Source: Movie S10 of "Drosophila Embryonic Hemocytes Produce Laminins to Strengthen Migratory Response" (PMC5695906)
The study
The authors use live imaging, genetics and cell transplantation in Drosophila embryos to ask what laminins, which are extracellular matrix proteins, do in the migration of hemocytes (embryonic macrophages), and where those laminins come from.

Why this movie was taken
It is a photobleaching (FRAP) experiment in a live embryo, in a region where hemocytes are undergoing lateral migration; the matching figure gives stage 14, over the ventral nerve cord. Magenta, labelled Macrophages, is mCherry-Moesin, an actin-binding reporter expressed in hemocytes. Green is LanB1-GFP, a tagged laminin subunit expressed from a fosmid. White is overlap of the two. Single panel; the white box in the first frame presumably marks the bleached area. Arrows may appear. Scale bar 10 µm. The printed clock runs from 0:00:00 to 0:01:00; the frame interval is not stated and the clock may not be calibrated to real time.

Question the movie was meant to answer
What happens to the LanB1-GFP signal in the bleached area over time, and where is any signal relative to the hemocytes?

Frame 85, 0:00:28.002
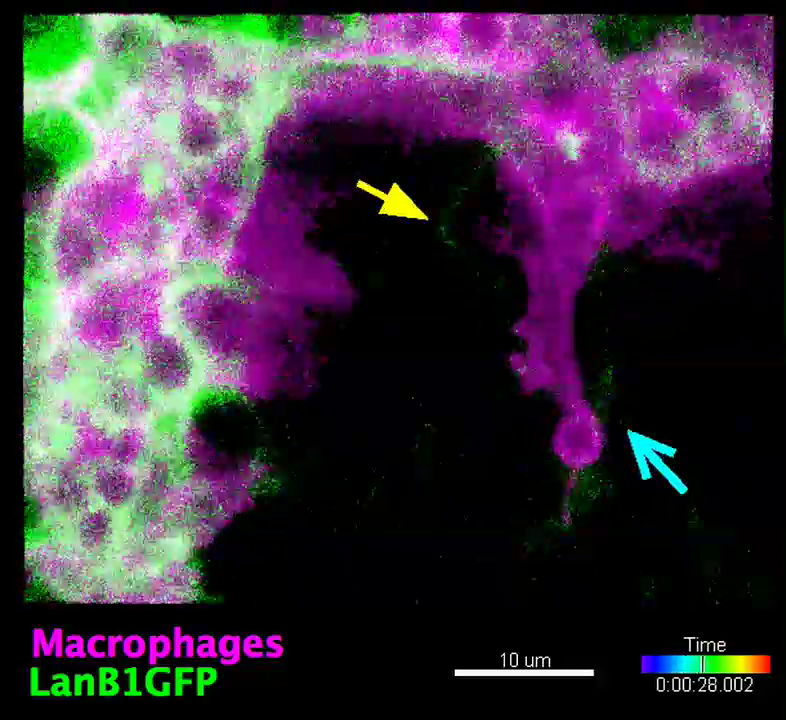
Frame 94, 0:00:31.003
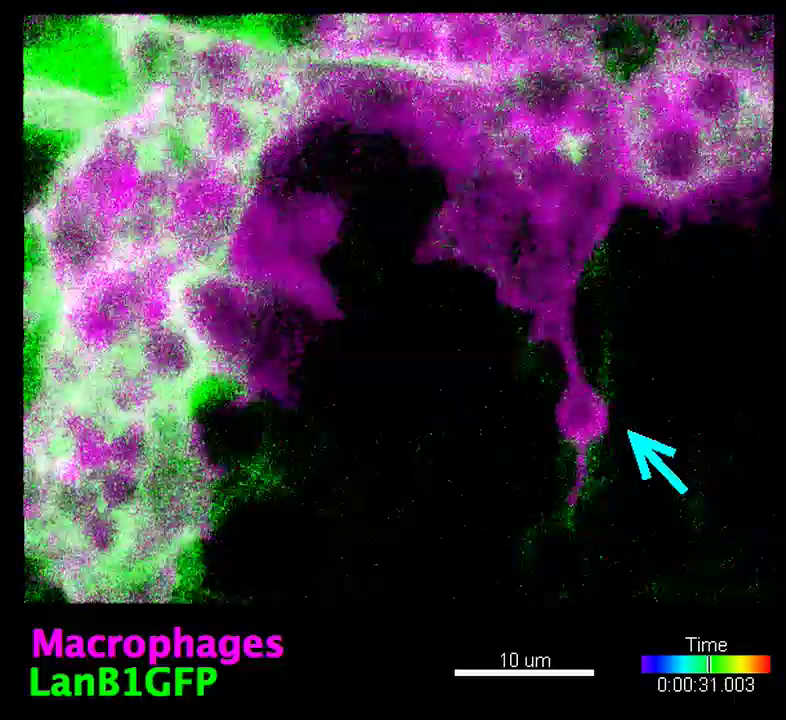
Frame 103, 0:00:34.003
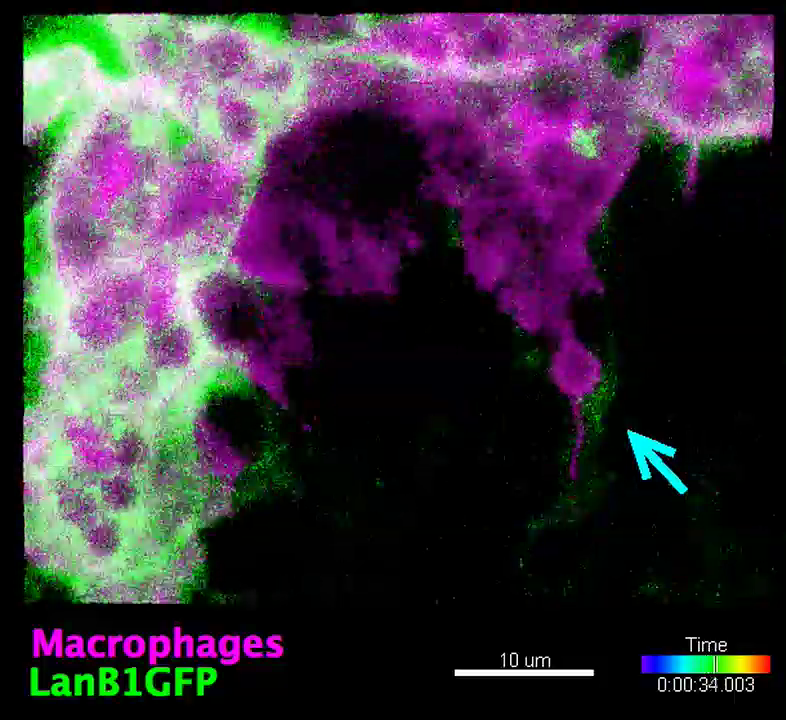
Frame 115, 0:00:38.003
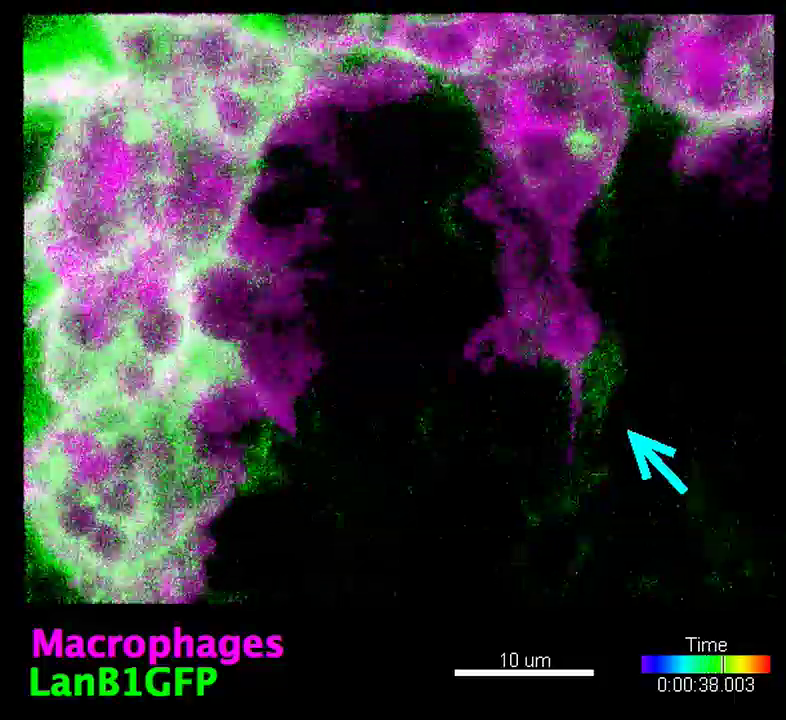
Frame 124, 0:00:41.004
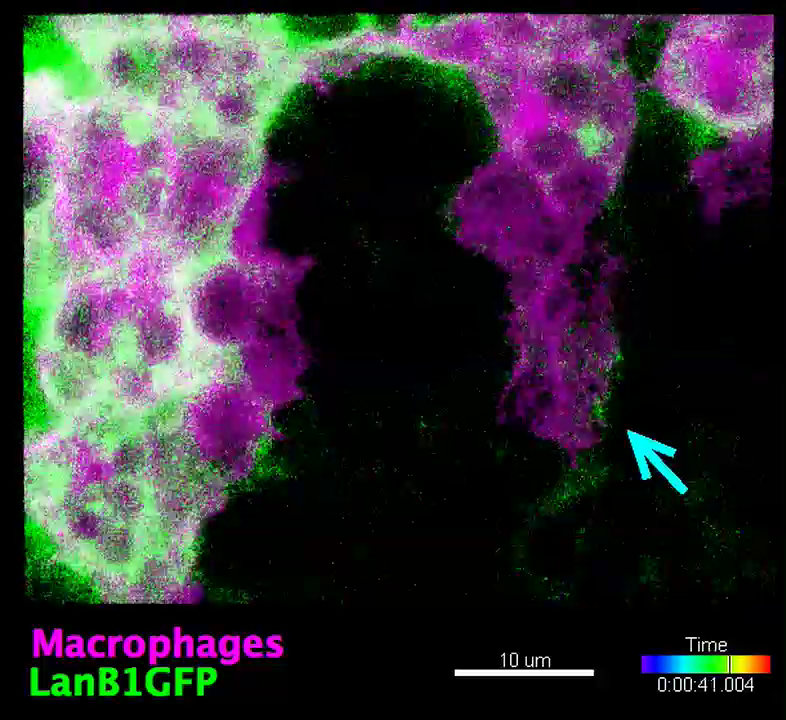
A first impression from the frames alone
A laminin patch travels with the retreating bulb while neighbouring laminin stays fixed. Seen: the brightest returning LanB1-GFP stays next to the bulb as it draws back about 8 µm, while the arc and distal curved trace hold position. Total signal along the process also rises around frames 103-115, so transport alone does not explain it. Established: other work reports a soluble laminin halo where hemocytes hold nerve cord and epidermis apart (PMC5714436). Inference: this is a soluble pool in a moving pocket, laminin on the cell surface, or matrix being dragged. The two behaviours beside one cell suggest two laminin pools.

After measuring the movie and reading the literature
Laminin briefly follows one retracting blood cell tip
After bleaching, returning laminin beside one fly macrophage moved back with the cell's tip during one withdrawal but stayed in place when the same cell process later narrowed, so some of it was mobile at that time; loose laminin in a fluid gap, already described by others, is the simplest explanation but was not tested here.

Fly macrophages (hemocytes) move in the narrow gap between nerve cord and epidermis. Here LanB1-GFP was bleached around one hemocyte whose long process ends in a bulb. The first reader saw returning laminin travel with the retreating bulb while other laminin stayed put.

No test of mechanism is possible on this movie: it has no volume marker and no second bleach. What can be tested is the motion, in one cell. In its one bulb withdrawal, the laminin peak moved with the bulb for 9.6 µm, staying 1-3 µm distal to its centre. A bulb-fixed profile explains 85% of the variation against 29-30% for image- or tissue-fixed ones. However, a steadily moving frame does nearly as well (83%) and individual steps match poorly (r=0.22), so exact locking is not shown. Uncovered pixels brightened to 22.5, fell to 9.6 after the bulb passed and recovered when the cell spread back, which argues against simple covering and uncovering. Total signal tripled, so laminin was also arriving.

The same test went against a general rule. Sites vacated early and late in the withdrawal lost little or only part of their signal, and when the process narrowed later, vacated pixels kept most of it (53 to 57, 57 to 46, 49 to 45), even as the bulb re-extended. Thus the laminin left with this process in 1 of 2 withdrawals. The supposedly fixed traces also drifted together by about 1 µm.

In the unbleached LanB1-GFP movie (mmc9), laminin rises within 2-4 µm of hemocytes in 2 of 2 panels, but outlasts the cell in only 1 of 2.

The simplest reading is soluble laminin in a gap the bulb props open, which I put at about 0.55. The mechanism is in print: PMC5714436 reports LanB1 and LanA halos and trails identical to secreted GFP, a mobile LanA fraction, hemocytes separating nerve cord from epithelium, and laminin sheets more stable than the halos. Carriage on the cell surface, dragging and secretion with loss all remain open; the one-sided patch and the later retention need extra assumptions under the pocket model.

The source paper shows process-side signal in Figure 3D and follows the patch with arrows in the movie, but calls it deposition in trails. The retraction falls between its panels. What is left as new is small: one withdrawal in which arrowed signal did not behave as a laid-down track, followed by one in which it could have. I rate it a new case of a known kind.

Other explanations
1. Laminin bound to the hemocyte surface and carried, about 0.15. For: stays beside the bulb. Against: reaches 2-3 µm off the Moesin edge on one side (Moesin-poor membrane not excluded) and does not follow the bulb when it re-extends.
2. Matrix dragged or elastically gathered by the retraction, about 0.12. For: proximal signal rises as distal falls. Against: nearby traces show only a shared drift of about 1 µm, and total signal rises.
3. Local secretion moving with the cell plus local loss, no transport, about 0.10. For: total rises threefold; weak step-locking. Against: it needs rapid loss from the wake at k28-31 and none at k50-59.
4. Focus or tilt change, about 0.05. Against: distal and far signal do not dim together; single plane or projection, not excluded.
5. Masking and unmasking, about 0.03. Against: dimming is in uncovered pixels.
Video artefact: triplicate frames and arrows were handled.

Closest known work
PMC5714436 (opened by passages; figures and movies not seen). Same: LanA and LanB1 halos and trails around hemocytes over the VNC, identical to secreted-GFP; mobile LanA fraction by FRAP; halos explained by hemocytes separating VNC and epithelium; stable laminin sheets contrasted with halos and trails fluctuating in seconds. Left as new: one halo withdrawing with a retracting process in a bleached field and emptying from its wake, then staying put at a later withdrawal.
PMC5695906 (opened; source): same movie, read as deposited trails.
PMC10390342 (abstract opening only): collagen IV flow in VNC condensation, a lead for the slow common drift, not tested.

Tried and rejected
Ran after the first report: other withdrawals, better nulls, both mmc9 panels. The claim that the signal generally leaves with the cell failed (k50-52 retains it). Dim lamella withdrawals of the same cell and neighbour start mostly below 15 and are mixed, so they were not counted as clean events; the output was cut at 6,000 characters, so late neighbour and right-lamella events were not read. The claim that trails outlast cells in mmc9 held in the left panel (lag +4: 1.03, -4: 0.56) but not the right (0.22 versus 0.79). Real-lag signal at 2-4 µm beat all 40 long-lag controls in each panel, though these lags are not independent. First kymograph included arrows; redone masked. Phase-correlation drift was weak, remeasured in a check. Peak tracking at k19-24 jumped and was not used. Searches found nothing closer.

